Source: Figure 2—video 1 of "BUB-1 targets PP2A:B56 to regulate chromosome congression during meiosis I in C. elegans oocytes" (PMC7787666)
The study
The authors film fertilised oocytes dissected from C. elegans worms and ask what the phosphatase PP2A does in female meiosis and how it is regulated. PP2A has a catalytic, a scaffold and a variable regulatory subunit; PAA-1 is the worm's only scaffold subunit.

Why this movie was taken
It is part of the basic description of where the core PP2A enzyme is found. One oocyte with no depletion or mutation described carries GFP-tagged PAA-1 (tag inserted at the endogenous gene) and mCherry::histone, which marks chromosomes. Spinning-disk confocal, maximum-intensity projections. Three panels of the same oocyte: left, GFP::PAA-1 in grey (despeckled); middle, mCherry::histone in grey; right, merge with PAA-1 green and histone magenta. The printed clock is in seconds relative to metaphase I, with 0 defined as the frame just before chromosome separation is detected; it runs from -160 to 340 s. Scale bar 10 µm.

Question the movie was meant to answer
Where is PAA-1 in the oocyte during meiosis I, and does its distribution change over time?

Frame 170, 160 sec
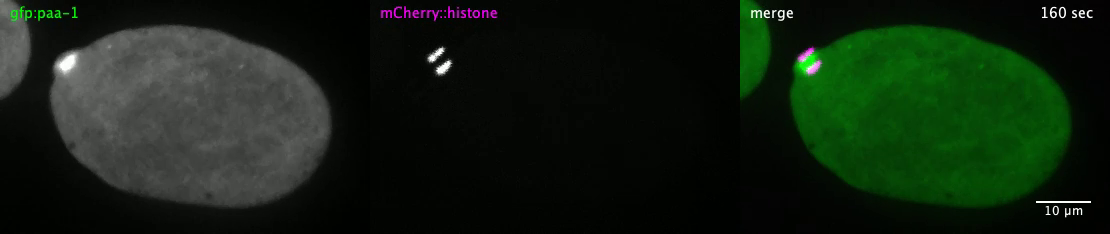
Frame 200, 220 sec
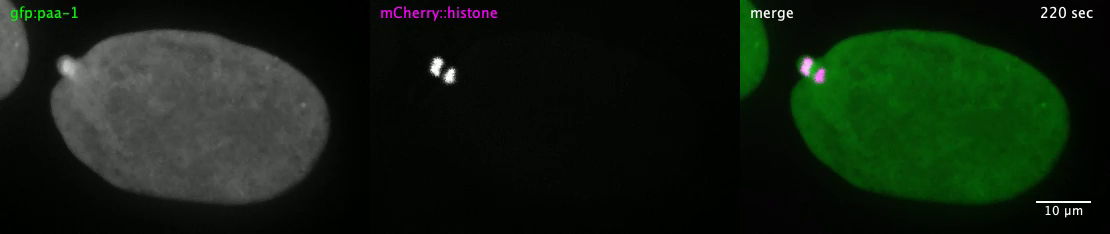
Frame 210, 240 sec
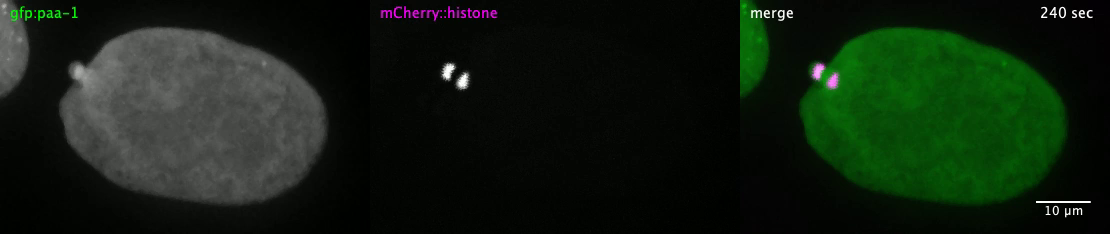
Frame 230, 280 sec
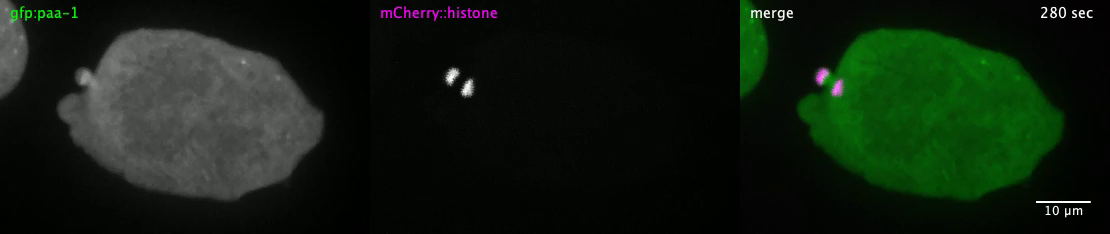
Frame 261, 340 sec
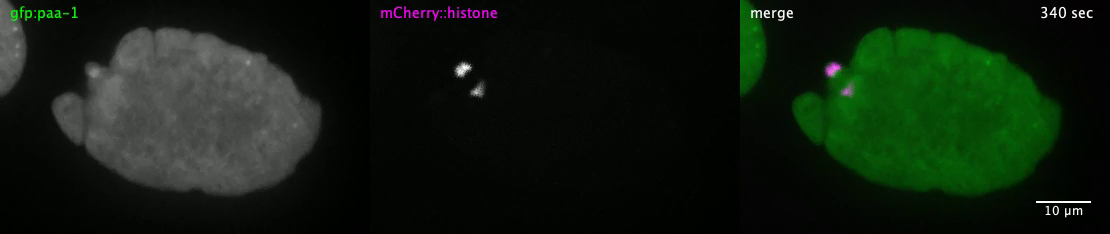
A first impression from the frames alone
Chromosome separation nearly stalls while the neck narrows and PAA-1 leaves, then resumes when little PAA-1 remains. Seen: the sets go only from about 2.8 to 3.0 µm (160-220 s), then 3.3 µm at 240 s, 3.7 µm at 280 s and about 4.4 µm at 320 s (values from the notes). PAA-1 starts to dim within the pause, and whole-cell shape change is clear by 260 s. Established: C. elegans central-spindle microtubules help push chromosomes apart in anaphase. Inference: there may be two mechanical phases, first spindle-driven separation and later movement helped by ring closure, cortical contraction or cytoplasmic displacement. Loss of PP2A could also change the central spindle. The changing axis in a projection could mimic a pause.

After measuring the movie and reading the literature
Chromosome separation seems to slow before polar-body pinching
In a worm egg the two chromosome sets appear to stop moving apart as the polar body begins to form, but in this film the stop largely disappears when the tilt of the dividing chromosomes is allowed for; two of five normal eggs still slow after that allowance, and only one of them then clearly speeds up.

The decisive tests are missing: there is no 3D distance, membrane marker or ring-blocked oocyte, so tilt is inferred and every cause is untested.

When a worm oocyte first divides, two chromosome sets separate, first as the spindle shortens and then as microtubules between them push (Laband 2017). One set leaves in a polar body. The first reader saw the sets nearly stop at 160-220 s and move again as PAA-1 faded.

The numbers are right: 2.75, 2.83, 3.00, 2.98, 3.30, 3.56, 3.67 µm at 160-280 s, almost independent of threshold. But there is one image per 20 s, the rate falls gradually from 60 s, and only 200-220 s is flat.

At that step the axis turns by about 23 degrees in the picture (160-240 s), and plates seen edge-on before look broader. Treating them as tilted discs gives 26-29 degrees at 220 s and a nearly steady rise of 0.6 µm/min. So the reader's own caveat can account for the stall here.

Among five wild-type oocytes followed past 240 s, three flatten clearly in projection. After correction two still do, at 180-220 s, and just one then clearly speeds up, to 4.77 µm at 260 s. The other has 19-24 degrees of modelled tilt and resumes weakly. A tubulin oocyte shows one dip and was not corrected. A CLS-2 oocyte contradicts the claim, moving 0.7 µm in the same minute. Fig2-video4 ends too early. The behaviour is therefore possible in some oocytes, not general.

In the three wild-type PAA-1 oocytes the renewed rise comes close to bud appearance. This is timing alone; cortical contraction pushing the spindle through the ring is already a published model.

PP2A is an unlikely trigger. PAA-1 falls smoothly through slow and fast intervals, though saturation hides its level before 180 s. One BUB-1 motif mutant with little spindle PAA-1 slows mildly and accelerates too, but its PAA-1 also declines, so the trigger is disfavoured rather than excluded.

The source text and Figures 2 and 4 report PAA-1 fading, not separation speed. Figure 2 supplement 1 and the remaining figures were not opened because the call budget ran out. The nearest opened paper puts a transition at 2.54 µm, near this oocyte's slowing. What is left as new is a later slowing just before ring closure, in a minority of oocytes; one key paper was unavailable.

Verdict: in this film mostly projection tilt, with weak evidence for a real slowing elsewhere. Low interest.

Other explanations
A. Known anaphase A to B transition: placed at 2.54 µm by Laband et al., near the main oocyte's slowing at 2.6-2.9 µm. Against: the other two flatten at about 3.2 and 4.0 µm. About 35% as cause of the mild slowing in the main oocyte.
B. Loss of PP2A triggers renewed separation. For: correlation in time. Against: a BUB-1 L282A,V285A oocyte (1 of 1) with a raw between-plate PAA-1 of about 105 (wild type about 240; not background-subtracted) also slows to 0.42 and speeds up to about 1.0 µm/min; PAA-1 falls smoothly through slow and fast intervals. PAA-1 also falls in that mutant, so it is not a clean exclusion. About 7%.
C. Ring closure or cortical contraction drives the later movement. For: in 3 of 3 wild-type PAA-1 oocytes the renewed rise comes within about 20 s of bud appearance. Against: timing only; the CLS-2 oocyte separates steadily; no ring-blocked oocyte. About 20%.
D. Noise, registration, compression or movement between z planes. Threshold SD is 0.01 µm and whole-frame registration cancels in a distance, but blur from movement during a stack cannot be tested. About 5-10%.

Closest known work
Nearest opened: PMC5684144, Laband 2017 (passages): centroid distance over time, A to B transition at 2.54 µm, polar body extrusion beginning about mid-anaphase B at 3.51 µm, central-spindle pushing. Same measurement and two phases. What would be left as new: a second slowing after that transition, just before ring closure, in a minority of oocytes. Its plotted curves were not viewed.
PMC7571700 (opened passages): cortical contraction is a published model for pushing the spindle through the ring; extrusion does not need chromosome separation. Separation speed not tied to ring closure in the passages read.
PMC11364988, PMC11222656: report anaphase velocities; no pause in the passages read. PMC8225387: midzone extends to the end of anaphase.
PMC10569601: search result only, not opened. PMC7577052 (Danlasky 2020): not available.

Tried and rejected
The literal 160-220 s pause: rejected, distance still rises 2.75 to 3.00 µm by 200 s even in projection. PAA-1 loss as trigger: disfavoured, not excluded. Five thresholds: stable for main, but in fig3-video3 mean threshold SD is 0.18 µm, driven by failures whose exact frames I did not isolate; its mean and single-threshold values agree to about 0.05 µm up to 280 s and part company at 300 s, and its raw distance falls from 4.03 to 3.17 µm at 320-360 s. CLS-2 wild type flattens only at 300-360 s, a different stage. The bottom row of fig3-video3 (printed 'wild type', caption bub-1(RNAi)) is also flat at 220-300 s (3.30, 3.26, 3.21, 3.26, 3.09), but its chromosomes are ragged and the label is ambiguous, so it was not counted.

